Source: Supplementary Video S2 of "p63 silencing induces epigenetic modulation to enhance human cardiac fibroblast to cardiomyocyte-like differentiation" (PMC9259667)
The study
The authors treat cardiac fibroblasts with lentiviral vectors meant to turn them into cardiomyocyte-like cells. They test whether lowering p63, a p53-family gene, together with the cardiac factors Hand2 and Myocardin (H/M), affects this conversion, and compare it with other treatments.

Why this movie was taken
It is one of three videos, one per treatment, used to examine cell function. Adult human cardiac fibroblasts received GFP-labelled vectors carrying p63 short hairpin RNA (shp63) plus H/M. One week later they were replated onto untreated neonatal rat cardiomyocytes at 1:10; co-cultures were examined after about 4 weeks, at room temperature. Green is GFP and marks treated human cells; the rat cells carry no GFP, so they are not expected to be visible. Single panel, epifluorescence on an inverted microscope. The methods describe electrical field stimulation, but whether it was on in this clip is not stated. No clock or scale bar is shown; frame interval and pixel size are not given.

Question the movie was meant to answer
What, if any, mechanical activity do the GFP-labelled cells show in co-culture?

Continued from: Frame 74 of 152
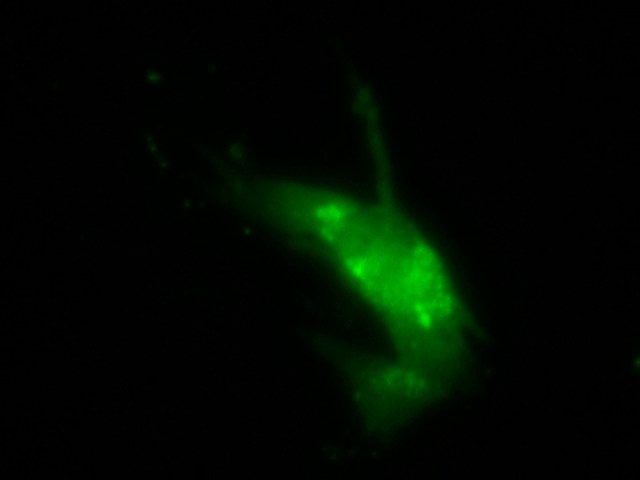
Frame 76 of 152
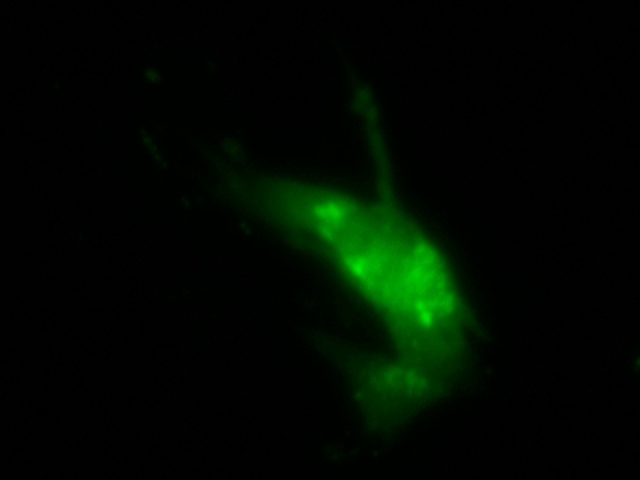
The treated cell is caught at the next stretch in frame 76, about 1.7% longer than in its short state. Granules near the tapered end move outward, while the deep granules slide mainly sideways. Frame 75 repeats 74, which still held a little of the last stretch, so no rest is shown in between.

The specks beyond the tapered end, compact at 75, appear doubled at 76, with light at both the resting and the displaced positions. The layer therefore jumped between the two within one exposure, and the smaller stretch is probably an average over both. The tissue there moves farther than the granules inside the cell, which again favours pull from unseen contracting rat cardiomyocytes. Because the image covers both positions, it cannot show whether the layer or the treated cell moved first.

This stretch comes five frames after 71. Counting those at 52, 56, 63, 67 and 71, 47 to 76 spans six cycles averaging about 4.8 frames, steady enough for pacing or regular spontaneous beating. Active contraction by the treated cell remains undemonstrated.

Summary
A human cardiac fibroblast given shp63 plus Hand2/Myocardin lies among rat cardiomyocytes that carry no GFP. In cardiomyocytes generally, each action potential releases calcium, sarcomeres shorten, and the tissue relaxes as calcium is cleared. Here the attached GFP-positive cell alternates between a short state (1, 21, 45, 50, 65, 69) and one about 3% longer (4, 23, 47, 67, 71); the dim lobe is strained by only about 0.5%. Short lengths agree closely throughout, so recovery is elastic, without contracture. Specks beyond its tapered end, probably fixed to the layer, move farther than its granules. Stretches recur about every 4.8 frames. The file holds only 35 distinct images up to frame 76, each repeated for two or three frames, and then plays the same sequence again, so apparent pauses and one-frame jumps between them are not real timing. Unseen rat cardiomyocytes probably supply most of the pull.

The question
The movie answers partly. The GFP-labelled cell clearly shows rhythmic, reversible mechanical activity in step with the layer around it, with real strain inside the cell. The video's legend describes the treated cells as contracting synchronously with surrounding rat cardiomyocytes; synchrony is visible, active contraction is not demonstrated. While the layer between specks beyond the tapered end shortens by 4 to 5%, the treated cell lengthens (28, 47, 52, 67, 71), which favours passive stretching by rat neighbours. The short state fills more of the distinct images (16 of 35, against 9 fully long), modestly supporting it as rest, but specks are compact in both. No frame shows the treated cell leading. In the GMT control clip nothing moves, neither the labelled cells nor specks around them, so it cannot show what beating neighbours would do to a non-contractile cell. Calcium, sarcomeres and coupling are not visible, and this clip alone cannot show a p63 effect.

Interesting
First, strain in the layer is uneven. At 71 tissue between the speck chain and the outermost speck shortens by about 5%, tissue between chain and cell tip stretches by about 2%, and the layer along the concave side stretches by nearly 4%; at 74 all reverse. A contracting rat cell may lie beyond the tapered end, or one on the concave side may contract in the opposite phase. I am moderately confident of the pattern, less of its source. Labelling rat cells, adding beads and mapping strain would test it.

Second, the rhythm is very regular: the strain pattern repeats every 11 distinct images, about five beats in 24 frames. Pacing or a spontaneous pacemaker could do this. With only about two images per beat, the true rate, and even the order of events within a beat, could be disguised by the sampling. Timestamped, faster imaging with stimulation on and off would decide.

Third, doubled specks (8, 32, 56, 76) show that one change of state is a quick jump, while smeared ones (15, 39, 58) suggest that the other is slower. Taken in displayed order, lengthening is the quick phase. In human stem-cell-derived cardiomyocytes contraction took less time than relaxation in all 13 cells measured [PMC3984432], so quick lengthening would fit neighbours contracting; if sampling reversed the order, quick shortening would instead fit contraction of the treated cell. My confidence is low. Calcium imaging in both species, with laser ablation of neighbours or local blebbistatin, could separate active from passive motion.

